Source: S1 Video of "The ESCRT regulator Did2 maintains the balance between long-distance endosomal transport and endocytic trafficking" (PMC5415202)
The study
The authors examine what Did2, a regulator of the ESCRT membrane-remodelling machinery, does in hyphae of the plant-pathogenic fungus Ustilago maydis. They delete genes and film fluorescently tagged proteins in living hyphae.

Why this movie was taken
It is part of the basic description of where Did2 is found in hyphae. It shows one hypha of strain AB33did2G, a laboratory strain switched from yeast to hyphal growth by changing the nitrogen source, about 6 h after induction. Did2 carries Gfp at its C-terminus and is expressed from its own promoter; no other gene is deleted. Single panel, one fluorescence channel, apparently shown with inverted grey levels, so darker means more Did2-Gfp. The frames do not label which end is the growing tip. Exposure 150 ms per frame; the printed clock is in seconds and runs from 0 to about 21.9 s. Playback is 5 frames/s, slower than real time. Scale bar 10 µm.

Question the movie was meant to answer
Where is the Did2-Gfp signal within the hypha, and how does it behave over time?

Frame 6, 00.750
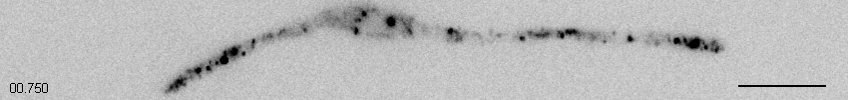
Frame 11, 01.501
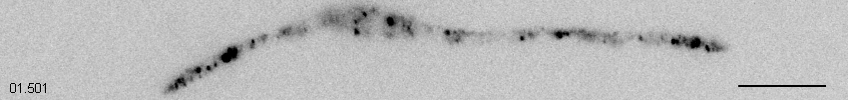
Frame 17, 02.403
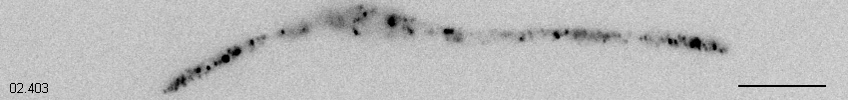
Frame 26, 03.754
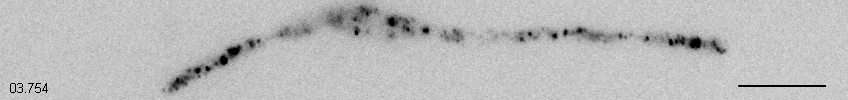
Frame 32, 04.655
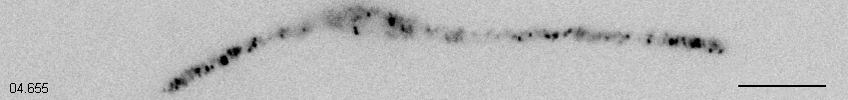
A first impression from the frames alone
A long-resting, Did2-rich compartment edges the wrong way, then leaves on one of the movie's longest runs. Seen: a compact, strongly labelled compartment stays within a few tenths of a micrometre for most of the first 10 s. It then shifts about 0.7 µm toward the end cluster (about frames 71-80), turns back (frames 83-84) and is most simply the punctum that runs inward about 7 µm by about 17.3 s and later resumes. The end cluster does not shift with it, so drift does not explain the back-step. Inference: restraint can be a reversible state of one endosome, rather than the mark of a separate stationary class such as late endosomes. The small opposite movement before departure would fit a tug-of-war between kinesin-3 and dynein, or loading onto an opposite motor after approaching a microtubule end. Identity through the crowded stretch near frames 84-92 is probable, not certain. The notes describe the run but do not link it to the earlier resting state.

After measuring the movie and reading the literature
Paused Did2 spot creeps back, then runs
In one fungal hypha, a bright Did2-carrying compartment stayed nearly still for about eight seconds, crept 0.75 micrometres toward the nearby cell end beside a fainter spot, and then ran more than 7 micrometres the other way; only one of eight measured departures showed such a backward step.

Said first: motors, microtubules and Rab identity are invisible in this movie, so no mechanism was tested, and the idea that a backward step precedes departure came out against, in 1 of 8 departures.

The observation itself holds. A compact Did2-rich compartment beside the large cluster in the right arm can be followed through all 147 frames. It moved inward about 1 um in the first 16 frames, rested for about 8 s with 0.07 um spread, crept 0.75 um toward the cell end by frame 80, turned, and ran inward 7.3 um at about 1.5 um/s. It paused, ran another 2.3 um, then reversed. The neighbouring cluster and the hypha did not shift with it. The step exceeds all resting null values, but it is one event chosen from many tracks, and it only returns the spot to about where it began.

That one compartment can rest and later run is supported for this spot, with about 8% left for an exchange with its neighbour. Of seven hand-picked spots, four went from pause to run and three never ran. Only this spot combined a rest of about 8 s with a run over 5 um. Similar tracks are visible by eye, uncounted, in wild-type Rrm4 and Rab5a kymographs. This does not show that the paper's static class is wrong: some spots stay put throughout, and this one had moved before resting. The Did2-Gfp fusion does not rescue the mutant, so this hypha's endosomes may not behave normally.

The cause of the backward step is open. No elongation was seen, as a tug-of-war would predict, though clipping weakens that test. A fainter punctum adjoined the spot as the step began and one was left behind at departure. Yet it had been close earlier without effect, and part of the brightness rise was a recovery from a dip.

Fig 2A already plots this trajectory without comment, and S5B shows another resting Did2 track that starts a short run. The scoring rule counts changes in direction as individual signals, which would hide such transitions. S4 and S6 remained unopened at the call limit. Pausing before dynein rebinding is already reviewed for fungal endosomes, and motors alone give pauses and reversals in vitro. The result is real but ordinary: one well-resolved case of stop-and-go endosome motility.

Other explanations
The back-step as a general prelude came out against: 1 of 8 departures. Excursions 0.76, 0.25, 0.21, 0.04, 0.23, 0.06, 0.21 and -0.01 um; resting null p95 0.31, maximum 0.50 um. The null pools overlapping windows from six hand-picked tracks (A, B, D, E, L1, L2; none from C).
1. Chance turning point of a wandering spot, picked from many tracks: about 50%. For: 7 of 8 departures lack the step. Against: 0.76 um exceeds every null value.
2. Contact or towing by the neighbour: about 15%. For: timing. Against: the neighbour was already close for several frames without effect; part of the brightness rise is a recovery; blurs overlap; n = 1.
3. Tug-of-war: about 12%. Against: predicted elongation (PMC10662051) is absent, axis ratio 1.27 rest, 1.29 back-step, 1.18 turn, though clipping weakens the test. PMC4148197 says kinesin-3-delivered endosomes in U. maydis do not bind dynein.
4. Loading at a microtubule plus end: about 8%; consistent with PMC4148197, no end visible.
5. Exchange of identity with the neighbour at frames 72-82, or at the dip of frames 88-89: about 8%, raised because the one left behind was nearly as bright (173 against 187).
6. Endosomes altered by the non-rescuing tag: possible contributor, untested. Against as sole cause: rest then run also visible by eye in wild-type Rrm4 and Rab5a panels.
7. Local flow or a sliding microtubule: about 5%. Some faint puncta run inward nearby at similar slope; flow analysis inconclusive; cluster does not move.
8. Drift or hyphal bending: under 2%.
Figures overlap and are not meant to sum to one.

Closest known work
Nearest opened: PMC4148197 (review, keyword passages). Same: fungal early endosomes usually pause before dynein rebinding, then run retrograde; turns by dynein binding or hopping between antiparallel microtubules. Differs: no Did2-bright compartment and no opposite step in the passages read.
PMC10662051 (opened, passages): vesicles with purified dynein and kinesin-3 pause, run and reverse, with elongation in pauses. Differs: in vitro; no elongation seen here.
PMC5415202 (source paper, opened by keyword and figures): plots this trajectory in Fig 2A.
PMC5880334 (opened, passages): basipetal maturing endosomes in A. nidulans; no rest-to-run passage found.
PMC4895713 (search abstract only): mostly diffusive peroxisomes and lipid droplets in U. maydis.
PMC3350553: not available.
Left as new: only the description of one trajectory, an 8 s rest, 0.75 um opposite creep and 7.3 um run, with a neighbour alongside.

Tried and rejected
Drift and bending: rejected. Back-step as general prelude: against, 1 of 8. Elongation as tug-of-war mark: none, weak test. Coordinated flow by structure tensor: noisy, inconclusive. Speed class: the automated search covered only one stretch (x 475-515) and speeds were bounded at 1.5-4.6 um/s, so a speed difference between bright and dim movers is not established. First multi-seed tracker: jumped between tracks for spots other than A; replaced by hand-guided path tracing. Kin3 rest-to-run identity: not established, so withdrawn from the repeat count.

